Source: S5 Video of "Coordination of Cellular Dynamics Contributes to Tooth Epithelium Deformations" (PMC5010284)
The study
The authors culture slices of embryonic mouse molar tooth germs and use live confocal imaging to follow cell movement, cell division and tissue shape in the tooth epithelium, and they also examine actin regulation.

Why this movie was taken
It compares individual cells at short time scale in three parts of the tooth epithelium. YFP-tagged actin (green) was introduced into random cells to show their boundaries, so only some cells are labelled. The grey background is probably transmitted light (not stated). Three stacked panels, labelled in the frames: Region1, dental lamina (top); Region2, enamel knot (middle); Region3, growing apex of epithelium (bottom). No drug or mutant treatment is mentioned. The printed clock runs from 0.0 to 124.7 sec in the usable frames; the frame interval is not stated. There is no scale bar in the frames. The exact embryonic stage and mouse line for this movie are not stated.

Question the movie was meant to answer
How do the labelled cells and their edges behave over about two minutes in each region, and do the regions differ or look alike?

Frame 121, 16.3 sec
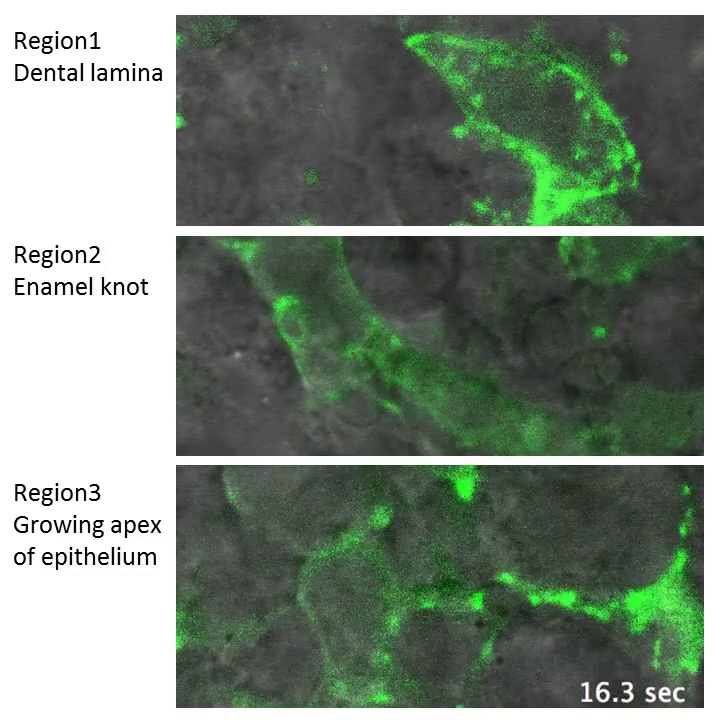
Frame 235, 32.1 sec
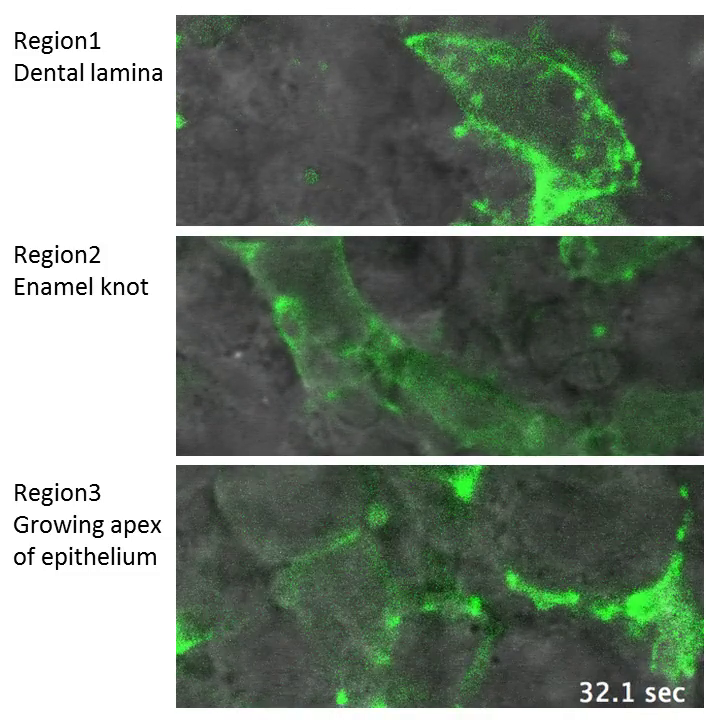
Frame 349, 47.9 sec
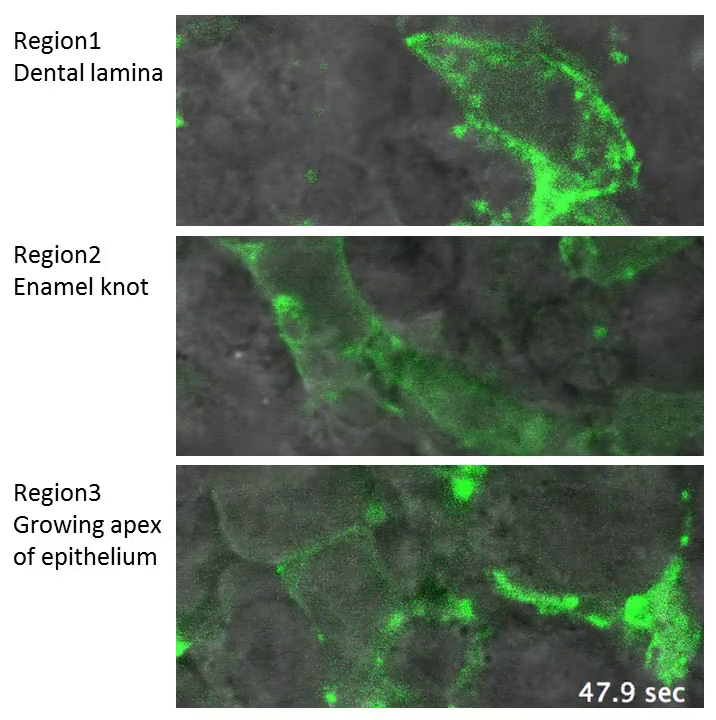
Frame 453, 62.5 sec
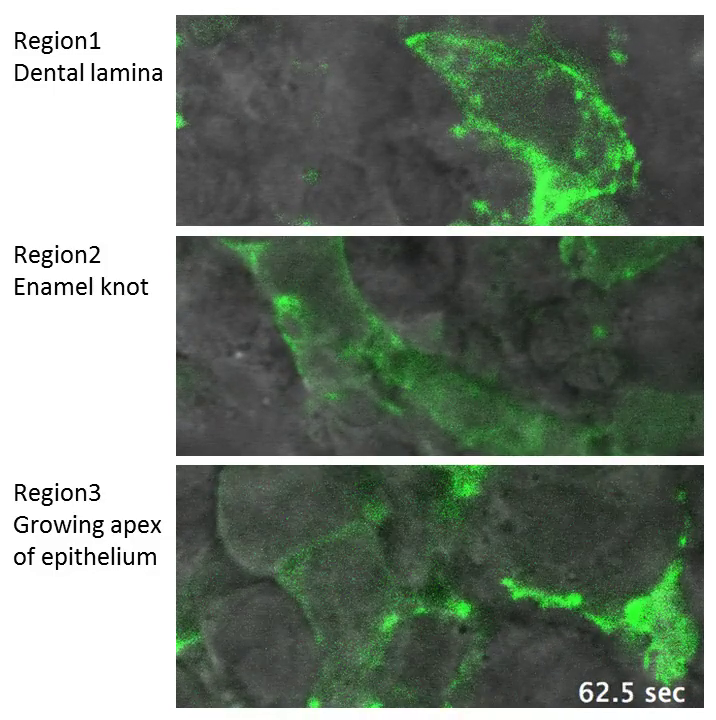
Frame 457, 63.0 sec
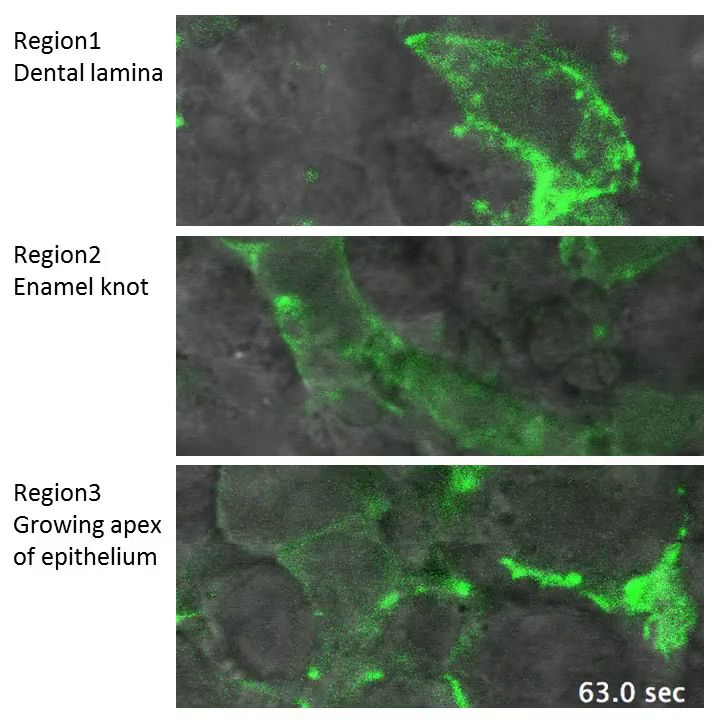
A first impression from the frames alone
Two separate apical structures change direction at about the same times, in opposite senses. While the lobe expands (about 16-35 sec), the beaded process draws back. As the lobe is pinched into a corner (about 41-48 sec), the process lengthens. When the corner's actin spot disperses (about 58-62 sec), the process shortens again. These are two structures with unlabelled cells between them, so local edge noise would not obviously align them. Inference: the packed neighbours may pass pressure or tension across several cells, so that one space closes as another opens. The main rival is a slow focus oscillation shared by the panel. Only about three turning points are visible, so this could be chance.

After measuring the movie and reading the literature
Two tooth-cell protrusions do not reverse together
In one pair of actin-marked cell extensions in a growing mouse tooth, each swings back and forth within a minute, but their main reversals are about 12 seconds apart and they move in the same sense about as often as in opposite senses, so this film does not show that they are linked.

The claim could not be tested where it matters most: there is 1 pair of structures, 1 recording and no depth stack. The one decisive test that could be run, frame-by-frame timing, came out against it.

In the growing apex of the tooth epithelium, a faint actin-labelled cell pushes out a lobe and pulls it back, while across the field another cell's beaded process draws back, comes forward and draws back again. The first reader proposed that they turn together in opposite senses, as if pressure passed through the cells between.

Both movements are seen, in a stretch without stage jumps. The process retracts about 16 px until 29 s, lengthens about 13 px until 47 s and shortens again. The lobe advances from 19 to 42 s and collapses mostly between 44.5 and 48 s.

The shared timing is not seen. The main reversals are 12 s apart. From 33 to 41 s, as the lobe advances most (+19.5 px), the process also lengthens (+9.2 px). When the lobe collapses (-14.7 px), the process changes by only +0.8 px. Opposite movement fills 51-57% of the time when both move, and zero-lag correlation is weakly positive. There is true opposition at 20-26 s.

One result leans the other way. If the lobe is allowed to follow by 8-9 s, correlation reaches -0.73, or -0.80 relative to the cell body. Randomised traces match this with two-sided p of 0.12-0.62; the most favourable one-sided value is 0.059. Delayed coupling is therefore unproven rather than excluded.

The spots and junction beside the process tip slide left with it by about 9 px while the bright cell body stays put. The outer bead of the process hardly moves, so its far part does lengthen. Whether neighbours pull it or it extends actively is untested.

A shared focus oscillation is unlikely: the transmitted-light scene does not return at the turning points in 3 of 3 windows, although sharpness correlates moderately with the traces in some. One-way depth drift remains possible: a new cell outline appears and a green spot halves in contrast.

The source paper's Fig 3A already marks the lobe as a membrane protrusion and calls protrusions here dynamic, without any timing comparison; Fig 4 and S6-S8 add none. The lobe looks like an ordinary bleb, by appearance only. The opened movies S3 and S4 cannot test coupling. Two real but not synchronous movements are what remains.

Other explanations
1. Simultaneous antiphase transmission across cells (about 4%). For: opposite at 20-26 s. Against: same sense at 33-41 s, little process response at 44.5-48 s, zero-lag r +0.16 to +0.25.
2. Delayed coupling, process first and lobe about 8-9 s later (about 8%). For: r -0.73 raw, -0.80 body-relative, one-sided p 0.059 in the latter. Against: other references and thresholds p 0.12-0.62, lag chosen afterwards, about two swings.
3. Shared focus oscillation (under 5%). Transmitted-light similarity falls with time difference and does not return at turning points in 3 of 3 windows. Against this dismissal: sharpness correlates moderately with the traces in some windows (process -0.55, -0.61, +0.18; lobe +0.63, +0.43, +0.27), partly slow trends.
4. One-way depth drift or tissue settling as the main cause of apparent edge motion (about 13%; probably contributes). For: a new cell outline appears at lower left, the upper green spot halves in contrast (34 to 17) while moving 8.6 px, the panel decorrelates, and the field is recentred soon after. Against: does not by itself give reversals. Not excluded without z-stacks.
5. Rigid xy stage drift: rejected, since the cell body and spots move differently.

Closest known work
Nearest: PMC5010284 (source; passages and Fig 3A opened): same lobe reported as a membrane protrusion. Left over: the process's own swings and the negative timing comparison; no positive new claim.
PMC7217937 (passages opened): live imaging of mosaically labelled mouse salivary placodes shows dynamic apical protrusions, mechanism extended to molars; no timing link between distant protrusions in the passages read.
PMC3989058 (passages opened): bleb life cycle of actin-poor growth, cortex assembly and retraction; resembles the lobe, different cells.
PMC10110502 (passages opened): neighbours' cortical tension changes bleb frequency in zebrafish germ cells; a neighbour effect, not synchrony.
PMC4632591 and PMC4445457 (search summaries only): oscillatory blebbing; coordinated contractile pulses.

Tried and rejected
The first script crashed on the dark spots and was redone. Process threshold 90 loses the tip before 30 s and lobe threshold 14 is noise-dominated; both dropped. Lobe values before about 14 s include jumps to other green edges and were not interpreted. Lobe threshold 18 and process threshold 40 keep the main turns within about 1 s. The earlier idea that the process is simply carried along was narrowed after the bead test: its outer bead hardly moves. Dental lamina and enamel knot shift at most 0.7 and 2.0 px, frame correlation 0.98 and 0.93 over the movie, against 0.64 in the apex by about the end of the pre-jump window. Searches 13-16, 26 and 27 found no report of such coupling.

